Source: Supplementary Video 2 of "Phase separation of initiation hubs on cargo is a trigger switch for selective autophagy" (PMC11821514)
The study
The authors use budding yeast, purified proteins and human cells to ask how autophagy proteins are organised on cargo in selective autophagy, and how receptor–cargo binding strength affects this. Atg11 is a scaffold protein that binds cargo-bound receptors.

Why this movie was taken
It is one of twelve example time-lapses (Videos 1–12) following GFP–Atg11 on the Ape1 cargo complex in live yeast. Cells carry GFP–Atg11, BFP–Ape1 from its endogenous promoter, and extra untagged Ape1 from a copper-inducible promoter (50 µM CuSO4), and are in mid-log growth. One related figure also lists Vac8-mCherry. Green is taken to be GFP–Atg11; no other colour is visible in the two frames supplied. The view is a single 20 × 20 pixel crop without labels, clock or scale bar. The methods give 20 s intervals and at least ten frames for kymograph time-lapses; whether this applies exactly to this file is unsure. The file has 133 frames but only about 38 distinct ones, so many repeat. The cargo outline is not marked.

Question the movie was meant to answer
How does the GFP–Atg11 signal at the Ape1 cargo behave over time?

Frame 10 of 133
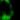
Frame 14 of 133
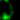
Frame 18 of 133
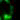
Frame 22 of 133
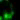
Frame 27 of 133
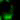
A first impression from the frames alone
Atg11 spots on the arc return to two preferred positions. Seen: the weak Atg11 on the arc does not fill it at random. It repeatedly forms a spot about midway (frames 10, 33-35, 48, 59-65, 70, 78) and another just beside the larger assembly (10, 22, 52-59, 74-77, 85-92, 118, 129). A dim gap separates them in frames 52-59 and 70. The notes follow single spots but do not say that the positions recur. Inference: freely mobile Atg11-receptor complexes on a uniform surface should make spots anywhere. Recurrence suggests lasting local traps, such as denser receptor, bound Atg9 vesicles or membrane contacts outside the view. An alternative is two long-lived small clusters that move in and out of focus. The few pixels and the compression could also favour certain positions.

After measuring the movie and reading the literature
Faint autophagy-protein spots: no clear preferred positions
In one cell, faint spots of the scaffold protein Atg11 on a dim stretch of an autophagy cargo come and go around two loose zones, but over 31 time points the preference is too weak, and too dependent on how it is measured, to show lasting docking sites.

Atg11 gathers in clusters on the surface of the Ape1 cargo. The first reader saw spots on a dim stretch between two bright clusters return to two places, and suggested lasting traps. All that follows concerns one arc in one cell.

Two tests the claim needs cannot be run here: raw, focus-controlled data, and imaging of Atg19 or Atg9. Others could. Video 1 is the full view of the same cell, so I fitted the ring at each of the 31 real time points, about 2 s apart, and unwrapped the arc from both files.

The spots appear in both encodings (r=0.85), though camera and deconvolution noise is shared. Peaks lean towards two zones, and a dim gap with signal on both sides occurs in 14 of the first 22 time points. But the zones are loose: peaks run from -30 to +18°, the two-group test is below 0.05 in only 4 of 12 variants, and raw rows are used almost evenly. Several 'lower spots' are shoulders of the larger assembly.

If traps last, a fixed pattern should persist. With a null that keeps the arc's ends and memory, the fixed fraction is significant in 3 of 20 variants, none of them from the main movie, and the two halves disagree. Simulated lasting spots of 30% of arc brightness would give 0.27; I measured 0.06-0.22. Strong traps are therefore unlikely.

Some results go the other way. Odd and even time points agree better than the null in 19 of 20 variants, and a simpler shuffle test was positive in 5 of 6. Other segments of this ring look far more fixed (0.49-0.87), but with the arc's noise added two of five fall to 0.14-0.20. So a weak fixed preference, 10-20% of arc brightness, is not excluded. It also cannot be separated from the pixel grid, because the cargo hardly moves and the dip lies close to a block row shared by both files.

A second cell (Videos 3, 4) and a third (Video 7) show mainly fixed clusters or slower changes, with no equally dim arc isolated for a fair comparison.

My reading (inference): brief fluctuations or speckle on a dim rim, crowded into a short arc. The Vac8 contact lies under the larger assembly, not at the spots. The paper already prints the two spots and gap in this crop as 'fission', which a reviewer doubted. Recurring positions are not reported there, and these data do not establish them.

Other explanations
1. Weak lasting traps or faint fixed clusters, about 10-20% of arc brightness (about 17%). For: odd/even agreement; dip at 0° with bumps near -15 and +15°. Against: halves disagree; 17 of 20 tests negative.
2. Pixel or compression grid (about 10%). For: the 0° dip lies within about one pixel of an 8-px block row shared by both files; the cargo moves only SD 0.27 px vertically over the first 22 time points, so cargo-locked and pixel-locked cannot be separated; a fixed frame is no worse (0.11-0.14 against 0.11). Against: smooth profile at the same rows on the left of the ring, though far brighter.
3. Two long-lived clusters moving in and out of focus (about 8%). For: the arc dims about 87%, the left cluster 28%. Against: halves disagree. Single plane: not testable.
4. Vac8 membrane contact holding the lower spot (about 5%). For: a Vac8 lobe lies just outside the ring. Against: its signal is at +42 to +66° (red 23-33), and only 5-6 at +12 to +24°.

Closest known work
PMC11821514 (source, opened): same cell and two spots, shown as fission in one pair of frames; immobile clusters at the vacuole. Left over: recurrence of positions on the weak arc, which my data do not establish.
PMC12674472 (opened): authors' summary; dynamic hubs rearrange toward the vacuole; no recurring sites mentioned in the passages read.
PMC8664900 (opened): Vac8 anchors Atg11-cargo at the vacuole; no rim-spot tracking in the passages read.
PMC6687201, PMC8814668 (abstract openings only): Atg11 tethers or recruits Atg9, a conceivable trap.

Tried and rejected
A first Gaussian-process null for peak grouping gave P=0.01, against my reading, but made 48 peaks against 22 observed, so I do not rely on it. The circular-shuffle null breaks the ends of the arc and ignores frame-to-frame memory; I replaced it with an end-preserving, memory-matched null. The contrast with brighter segments weakens once noise is matched. Following the cargo against a fixed frame did not separate the two. Five searches found no report of recurring positions. Not possible here: raw data, z-stacks, Atg19 or Atg9 imaging.

